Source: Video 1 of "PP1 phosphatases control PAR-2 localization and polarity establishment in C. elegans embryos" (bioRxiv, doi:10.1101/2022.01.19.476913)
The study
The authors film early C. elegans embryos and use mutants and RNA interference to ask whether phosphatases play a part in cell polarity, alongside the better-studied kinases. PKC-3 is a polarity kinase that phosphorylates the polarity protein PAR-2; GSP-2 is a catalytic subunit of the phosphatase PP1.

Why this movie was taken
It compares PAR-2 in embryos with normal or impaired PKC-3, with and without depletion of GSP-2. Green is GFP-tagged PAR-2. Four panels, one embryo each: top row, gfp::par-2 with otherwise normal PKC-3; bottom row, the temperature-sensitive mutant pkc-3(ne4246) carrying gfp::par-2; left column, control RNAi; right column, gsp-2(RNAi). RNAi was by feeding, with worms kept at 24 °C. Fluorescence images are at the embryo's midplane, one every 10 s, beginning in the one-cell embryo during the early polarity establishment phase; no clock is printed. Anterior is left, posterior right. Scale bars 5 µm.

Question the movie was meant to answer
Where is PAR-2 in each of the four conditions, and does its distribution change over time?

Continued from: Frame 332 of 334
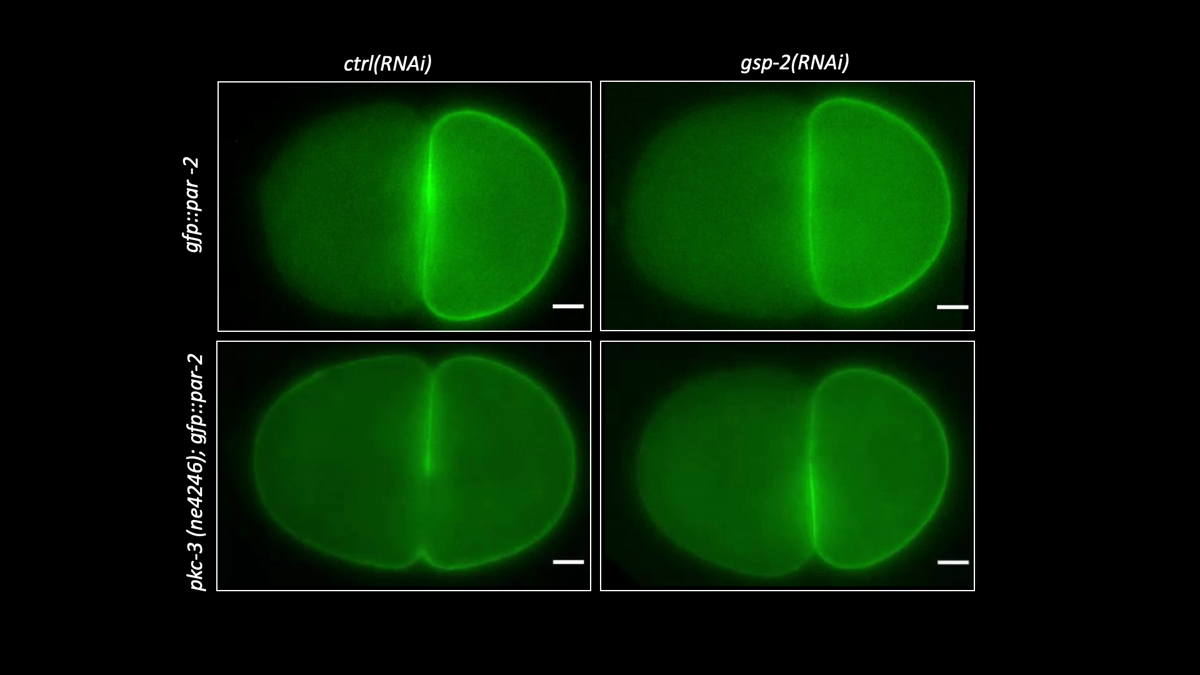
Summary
PAR-2 marks the zygote's posterior cortex because PKC-3 phosphorylation keeps it off the anterior; a phosphatase could restore its membrane binding. No clock is printed. Each 10 s image lasts three file frames and the first is held for about 18, so frames 38, 77, 120, 162, 204, 247, 289 and 332 fall about 1, 3, 6, 8, 10, 13, 15 and 17.5 min after the first image. Panels are separate embryos, not synchronised.

The control builds a posterior domain by frame 38 and sharpens it at the pseudocleavage furrow by 77. It keeps the domain through pronuclear centring (162) and passes it to P1 at cytokinesis (247–289). The gsp-2(RNAi) embryo loads PAR-2 late (by 77), then holds a stable cap and divides unequally. The pkc-3 mutant keeps PAR-2 all around, leans weakly posterior from about 142, and gives both future daughters PAR-2 rims. The double-deficient embryo starts with PAR-2 all around, begins a posterior bias by 120, clears most of its anterior rim by 204, and segregates PAR-2 mainly to P1 by 332.

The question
PAR-2 goes from mostly cytoplasmic to posterior in the control (frames 1–77). With gsp-2(RNAi) it gets there later and initially more weakly (77–162). In pkc-3(ne4246) it stays around the whole cortex (1–332), though the posterior rim rises from equal to the anterior one to about 1.6 times as bright (120–204). In pkc-3; gsp-2(RNAi) it shifts from the whole cortex to mostly posterior, reaching about 2.5 times the anterior rim (120–204). The movie therefore answers clearly where PAR-2 is and that its distribution changes in these four embryos. It answers the mechanism only partly: the pattern fits GSP-2 opposing PKC-3, but phosphorylation was not measured, cortical flow may also differ, and one midplane of one embryo per condition cannot show variability.

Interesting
1. The double-deficient embryo starts its bias as its furrows relax and clears its anterior afterwards (120–204). The single mutant gains a weaker bias at the same time, as do two other pkc-3 embryos in this study. Residual kinase or a posterior cue may act in both, with GSP-2 setting how far it goes. I am moderately confident of the timing, less so of the cause. Test: repeat with full chemical inhibition of PKC-3 (an analog-sensitive allele exists, PMC9391946), and track cortical myosin and PAR-6.

2. The gsp-2(RNAi) embryo loads PAR-2 about 3 min before its pronuclei meet, against about 5 min in the control, and on one flank first (38–77). It has early ruffles but only a shallow pseudocleavage furrow, so contractility may be weaker. The paternal pronucleus lies toward the other flank, which gives no support to a simple effect of its nearness. A diluted-dose gsp-2(RNAi) embryo in this study loads on time, so confidence is low. Test: measure NMY-2 flow, centrosome–cortex distance and loading time across many embryos and doses.

3. The interval from loss of the central nuclear shadow to furrowing is alike in the control, gsp-2(RNAi) and pkc-3 embryos, about 3.5–3.8 min, and about 4.4 min in the double. The late furrows of the pkc-3 embryos therefore mostly reflect later mitotic entry in these panels. All four furrows lie at 53–56% of length, so disturbed PAR-2 does not visibly move the furrow here. Confidence is moderate for timing and low for biology, with one embryo each. Test: time-stamped histone and tubulin imaging in many embryos, with a temperature-shift control.

